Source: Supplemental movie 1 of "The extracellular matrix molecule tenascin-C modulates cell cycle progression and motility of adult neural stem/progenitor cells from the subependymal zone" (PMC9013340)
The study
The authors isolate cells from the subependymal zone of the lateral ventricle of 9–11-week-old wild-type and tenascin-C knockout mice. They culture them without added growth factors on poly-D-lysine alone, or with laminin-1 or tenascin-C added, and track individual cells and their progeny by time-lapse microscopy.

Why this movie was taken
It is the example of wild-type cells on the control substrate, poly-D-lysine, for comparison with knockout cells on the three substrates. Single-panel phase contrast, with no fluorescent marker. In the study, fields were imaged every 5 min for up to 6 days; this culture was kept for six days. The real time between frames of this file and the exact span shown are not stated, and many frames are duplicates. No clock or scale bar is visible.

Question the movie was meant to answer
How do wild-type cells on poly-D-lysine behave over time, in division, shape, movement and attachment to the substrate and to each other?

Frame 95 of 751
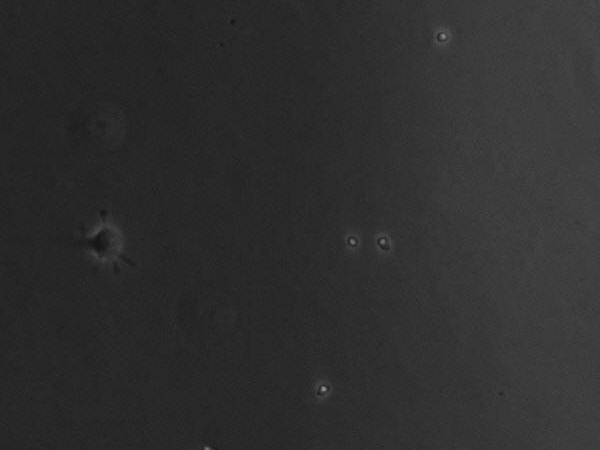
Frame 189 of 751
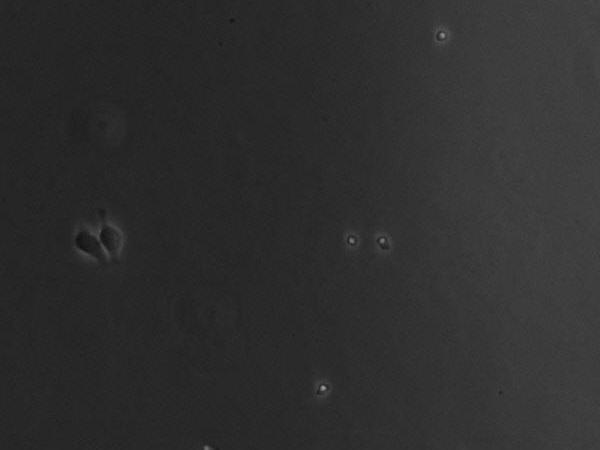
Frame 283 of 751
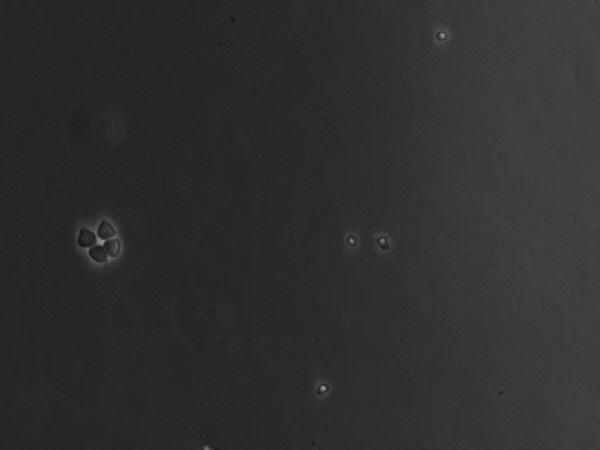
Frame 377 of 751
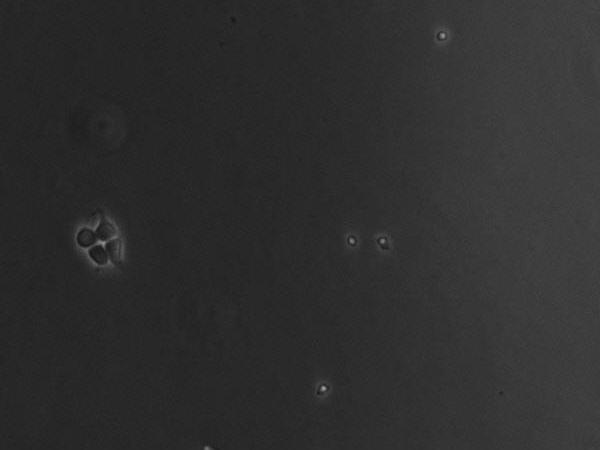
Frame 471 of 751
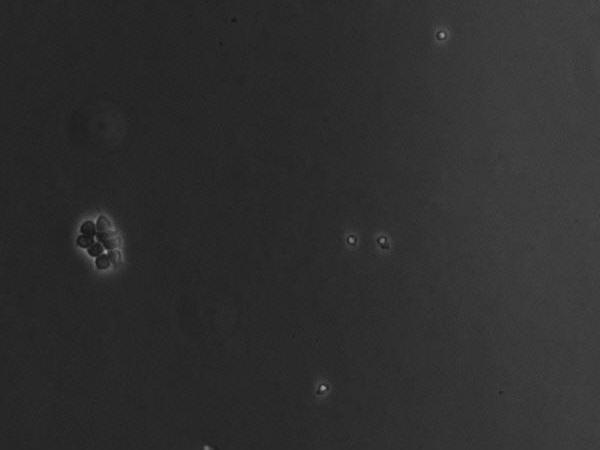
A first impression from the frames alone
Processes return to the same substrate sites after two rounds of mitotic rounding. Frames: the founder places a dark-tipped process at one pole (frames 65-129). A daughter has one at nearly the same spot (151-215). Both cells are smooth spheres without visible processes at frame 279, yet a granddaughter again reaches that spot at 301-408. A second site, near the founder's longest later process, is also reused at about frames 301-386, less exactly. Knowledge: retraction fibres and residual integrin adhesions can preserve a cell's footprint through mitosis. Inference: the lineage may keep a spatial memory on nominally uniform poly-D-lysine over two generations, through adhesive traces, secreted matrix or very thin fibres that survive mitosis. The notes suggest this only for the first division. The small, stationary clone makes chance reuse possible.

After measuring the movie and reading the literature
Dividing brain stem cells regrow arms in place
In three filmed clones of adult mouse neural stem cells, arms pulled in for division were put back on old sites, in 1 of 4 cases at the wild-type clone's first division (no better than chance) and in nearly all cases in the two clones lacking tenascin-C, much as daughters of other cultured cells refill their mother's outline.

Against the first reading: in the wild-type movie itself, counting all processes, 1 of 4 founder tips returned after the first division (p about 0.3), and the second division gave 0 to 2 of 3 depending on threshold and tolerance. From founder to granddaughters 0 or 1 of 4 returned, no better than chance. Memory across two generations is therefore not established.

One site is nonetheless striking. The founder's top tip sits at (101.5, 209.5), is absent while the cell is round, and the daughter's tip then sits at (100.9, 209.6) in 36 of 37 sampled frames. The spot is blank before use and during rounding. Before the second division another daughter's arching process takes over this region, and granddaughters return near that newer site, 7 px from the founder's. The lower-right site is reused only loosely. I read this as, at most, successive one-division returns with drift.

The knockout movies carry the stronger evidence. On poly-D-lysine, four arms vanish, both cells round, and 4 of 4 return within 3 degrees (p below 0.001 for random angles, 0.025 for rotation, 0.09 at a looser tolerance). On laminin, 3 of 3 clear arms return after the first division, though one lies at a static spot also dark in the round frames. After the second, four arms fall to 0-2% of their old pixels; three recover to 61-89% by frame 357 and the fourth later. The curved lower arm retraces its bend, which cluster geometry alone would not predict. On tenascin-C no division could be scored.

What is seen is return of arms across one division in two knockout clones and of one site in one wild-type clone. What holds the place is untested. A search for traces left during rounding was not significant in 3 of 3 movies, while the returned arms were detected (weakly in the wild-type movie). Retraction fibres or adhesions below phase-contrast resolution are the economical inference. Cell-made tenascin-C is not needed in these two clones; whether it changes the behaviour cannot be said from one clone per condition.

The paper's text, Figures 2-6 and captions concern cycle length, adhesion and migration and do not report this. The nearest known work, which I opened, shows daughters respreading along retraction fibres into the mother's footprint, lost when oncogenic Ras severs the fibres (PMC7614879). What remains new is only the cell type and the arm-by-arm return, without tenascin-C from the cells: a new case of a known kind.

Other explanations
Chance reuse: cannot be excluded for M1 as a whole (1 of 4); unlikely for M2 and M3.
Clone geometry (a compact 2x2 cluster pushes arms outward): about 0.15 as sole cause in M1 and M2, probable contributor. For: M2 rotation p rises to 0.09 at 12 degrees, because four spread arms fit many rotations. Against: M3 retraces curved arms; M2 angles agree within 3 degrees. No test separated cell position from footprint in M2.
Matrix footprint lasting two generations: about 0.05-0.1. For: mask overlap 0.18 peaks at zero rotation. Against: 0-1 of 4 founder tips, r 0.27 with p 0.13, 7-8 px shifts. Deposited tenascin-C is not required for the M2 return, since the cells lack the gene and none was coated.
Substrate speck: rejected for the M1 top site. In M3 a permanent dark dot lies beside the lower arm's side branch and static dark spots give peaks in the round frames, including 171 degrees, where one of the three M3 arms was scored, so M3 first division is cleanly 2 of 2 without it.
Process never withdrawn: visible arms are gone in sampled round frames; fibres below resolution remain possible and are part of the best explanation.

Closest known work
Nearest: PMC7614879 (opened). Retraction fibres hold a memory of interphase shape and daughters respread into the mother's footprint, measured by Jaccard similarity in MCF10A and lost when RasV12 severs the fibres. Same: return to the mother's footprint after rounding. Left as new: adult neural stem/progenitor cells, separate arms including a curved one, tenascin-C knockout. Missing here: any image of fibres.
PMC8257581 (opened): MDCK cells leave long-lived footprints with fibronectin and laminin that guide later movement. Differs: migration, not process tips after mitosis.
PMC7619237 (opened): isomorphic divisions keep cell shape through mitosis. Differs: here arms visibly retract.
PMC9106588, PMC10104879 (abstracts only): adhesion loss at mitosis.
Searches for neural cells re-forming processes after division gave no direct match; a limited search.

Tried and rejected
First crops cut off the top site, redone in a check. Fixed-spot intensity fails in granddaughters because the halo brightens the spot. M1 angular-profile and mask-overlap tests are not decisive because frames 1-39 already match. Whole-clone tip counting in M1: not above chance at the first division, threshold- and tolerance-dependent at the second. Residual-trace test while round: not significant in 3 of 3 movies. M2 first division is uninformative: the founder shows almost no processes and the daughters' four arms were new. M4: automatic search for round cells unusable; closer viewing shows mobile, blebbing, overlapping cells with no clean before/round/after series in the windows viewed.

